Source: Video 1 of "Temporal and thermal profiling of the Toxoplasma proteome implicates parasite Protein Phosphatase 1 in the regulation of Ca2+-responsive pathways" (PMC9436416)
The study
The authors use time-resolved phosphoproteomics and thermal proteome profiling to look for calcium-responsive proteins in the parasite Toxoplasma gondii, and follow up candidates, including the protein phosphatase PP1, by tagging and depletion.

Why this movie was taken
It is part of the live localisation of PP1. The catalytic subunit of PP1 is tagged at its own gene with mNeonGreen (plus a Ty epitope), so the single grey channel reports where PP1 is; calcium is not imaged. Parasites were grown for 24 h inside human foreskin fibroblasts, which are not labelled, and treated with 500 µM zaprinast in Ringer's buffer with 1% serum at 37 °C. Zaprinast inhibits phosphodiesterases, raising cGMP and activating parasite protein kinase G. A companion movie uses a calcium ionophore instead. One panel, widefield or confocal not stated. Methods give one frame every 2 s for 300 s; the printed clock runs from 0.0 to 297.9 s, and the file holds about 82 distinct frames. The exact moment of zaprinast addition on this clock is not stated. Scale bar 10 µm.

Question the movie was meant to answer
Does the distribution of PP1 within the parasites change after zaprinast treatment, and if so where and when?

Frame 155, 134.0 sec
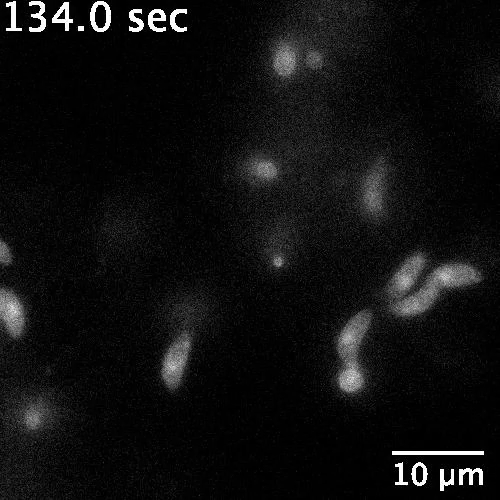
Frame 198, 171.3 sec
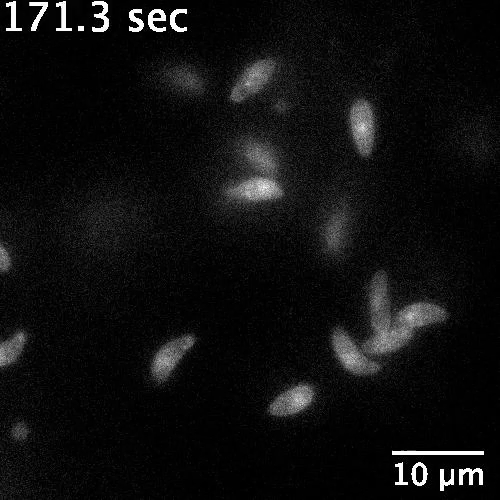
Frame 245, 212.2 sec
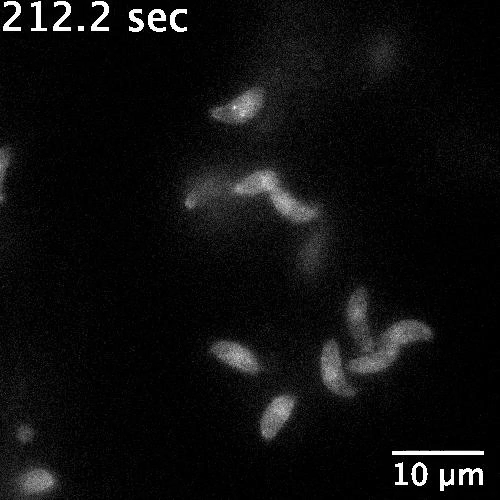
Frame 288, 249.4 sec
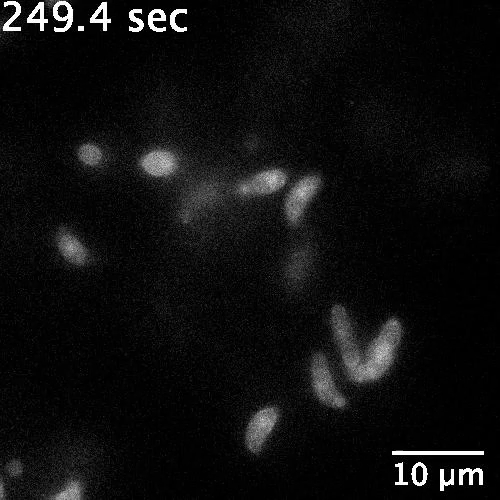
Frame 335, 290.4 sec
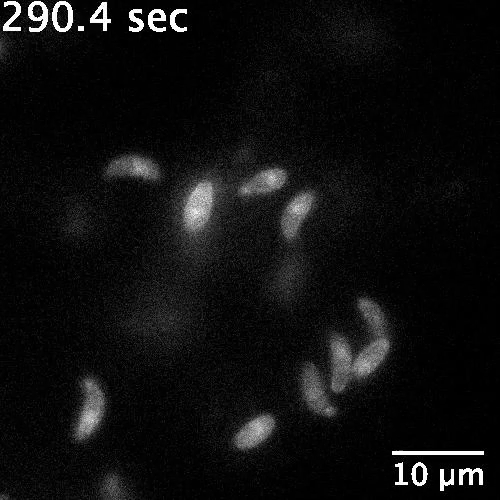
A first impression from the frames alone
Separated parasites share a slow, decelerating drift, suggesting that a retracting host layer carries them. Seen, with positions read by eye from the contact sheets: from about 127 s, well-separated objects move in nearly the same direction, down and left. The blurred parasite, the faint disc and the right-hand group each move roughly 12 to 14 µm by 298 s. Motion is fastest early, about 0.15 to 0.2 µm/s, and slows to a few hundredths of a µm/s. This is far slower than the gliding bursts and continues whatever the shape or focus of each body. It does not look like simple stage drift: from about 160 to 227 s a lower-left disc stays almost still, and the flat middle parasite holds its place while the others move several µm. The parasite left of centre drifts only early and less. Inference: the host fibroblast or its remnant retracts after egress and pulls attached parasites along, while a few cells grip another surface. The notes treated these cells as resting or pivoting in place, so some displacement attributed to parasites may be the host's.

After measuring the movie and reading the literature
Freed parasites drift together after leaving host cells
In one movie of Toxoplasma bursting out of its host cells, six of six well-separated bodies that could be followed crept slowly the same way for about 40 seconds, and four of six continued later while two stayed put; what carries them, a shrinking dead host cell, slow fluid flow or something else, was not tested.

The cause of this drift cannot be tested in these movies: there is no host label, no bead on the glass and no immobile parasite, and the one model comparison possible does not separate contraction from plain translation. The movement itself is real.

Toxoplasma parasites leave their fibroblasts at about 70-95 s. At 127-168 s, 6 of 6 separated bodies that could be tracked creep left and down at 0.06-0.16 µm/s; a detector that did not choose the bodies finds 7 of 7 tracks doing so, some in one touching group. At 171-223 s, 4 of 6 continue and 2, a lower-left disc and the flat middle cell, are nearly still. By the end the blurred parasite has travelled 17 µm and the disc and lower round parasite 12 µm each. The blurred parasite slows with a time constant near 110 s; it is the only body fitted, and the round parasite and one group member do not slow smoothly. The shared heading is not there at 115-127 s, when the disc goes up and the upper parasite right.

Rigid stage motion fails after 170 s and the field was steady before egress, 0.35 µm a minute or less. Earlier, up to 0.06 µm/s could be common to the field. Video 2 warns of this: before egress its whole field drifts left and down at about 0.025 µm/s, as fast as the late motion here.

A slackening host remnant fits the timing, slowing and unequal speeds. But its haze may be out-of-focus parasites, no sink lies in view, and bodies over two different host sites share the early heading, as does an out-of-focus body at the right edge. Slow flow of the medium, with attached cells staying, fits about as naturally. I put host retraction at 40%, flow 25%, parasite traction 15%, stage drift 10%, a mixture or error 10%.

None of three other movies clearly repeats it. Video 2 has no common heading after egress; in videos 3 and 4 neighbours agree weakly in 11 of 12 windows, with few pairs. The claim is one field of one movie.

The paper uses the movie for PP1; Fig. 5C stops at 94 s, and Fig. 7 with its supplement reports calcium and egress time. Host cytoskeletal breakdown at egress is known; contraction of a dying host is known for Chlamydia. What is left is a coordinated drift of released tachyzoites: a caution for anyone scoring slow displacement as motility.

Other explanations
1. Slow flow or convection of the medium, firmly attached bodies staying (about 25%). For: one heading across two hosts' territories and across focus, the blurred body going farthest, no sink in view. Against: one other out-of-focus body goes mostly straight down at about 0.23 µm/s at 227-268 s, but its track falls to NCC 0.53. The stillness before egress does not test flow, since everything visible was held in cells. Needs free debris or beads; not available.
2. Parasites' own slow motility or traction on the host sheet (about 15%). For: group members pivot and change shape. Against: the disc and the blurred body show no gliding, and unrelated cells would not share a heading. Needs non-gliding parasites; not available.
3. Stage or sample drift as the main cause (about 10%). For: all 6 bodies move at 127-168 s, so up to about 0.06 µm/s could be field-wide; in video 2, 98% of 44 tracks drift left and down before egress, median 1.15 µm in 45 s, about 0.025 µm/s, the same heading as here and as fast as the late speeds (0.01-0.04 µm/s). Against: 0.11-0.35 µm per minute before egress in this movie, threefold speed spread, 2 of 6 still after 171 s.
4. A mixture, selection or tracking error (about 10%). For: disc and upper parasite move otherwise at 115-127 s; few independent bodies. Frame-to-frame jitter beat its null in only a minority of pairs (disc-blurred 0.44 against 0.22, crescent-disc 0.32 against 0.20, upper-round 0.33 against 0.22 and a few from 11 frames).

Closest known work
Nearest opened: PMC7763550: in its introduction, host calpain-1 breaks down the host cytoskeleton in T. gondii egress; its own movies show actin collapse as P. berghei liver stages leave. Same: host structure fails at egress. Left as new: coordinated slow displacement of already released tachyzoites, whatever its cause.
PMC8262949 (opened): T. cruzi egress with actin remodelling and sudden rupture; cites host membrane collapse for T. gondii. No post-egress drift in the passages read.
PMC5353685 (opened): after laser rupture of chlamydial inclusions, cells bleb and then contract after 15-30 min. Same: dying host contracts around exit. Differs: pathogen, timescale.
PMC9839348 (not opened, search result only): forces of moving T. gondii on a 3D matrix; relevant to the traction rival.
Ten searches found no measurement of passive displacement of egressed Toxoplasma; abstracts only, so absence is weak evidence.

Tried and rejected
Disc tracked forward through 171-216 s: failed (NCC below zero), rerun from 261 s both ways. Lower-left disc after about 223 s: dropped, a parasite arrives (NCC 0.25). Affine fit: overfits. Shared frame-to-frame jitter: no consistent coupling. Intact vacuoles of video 3 and 4 as passive markers of host contraction: inspected, no clear result. Central contraction in video 2: a few bodies close together, others move outward. No tool calls were left for further tests.

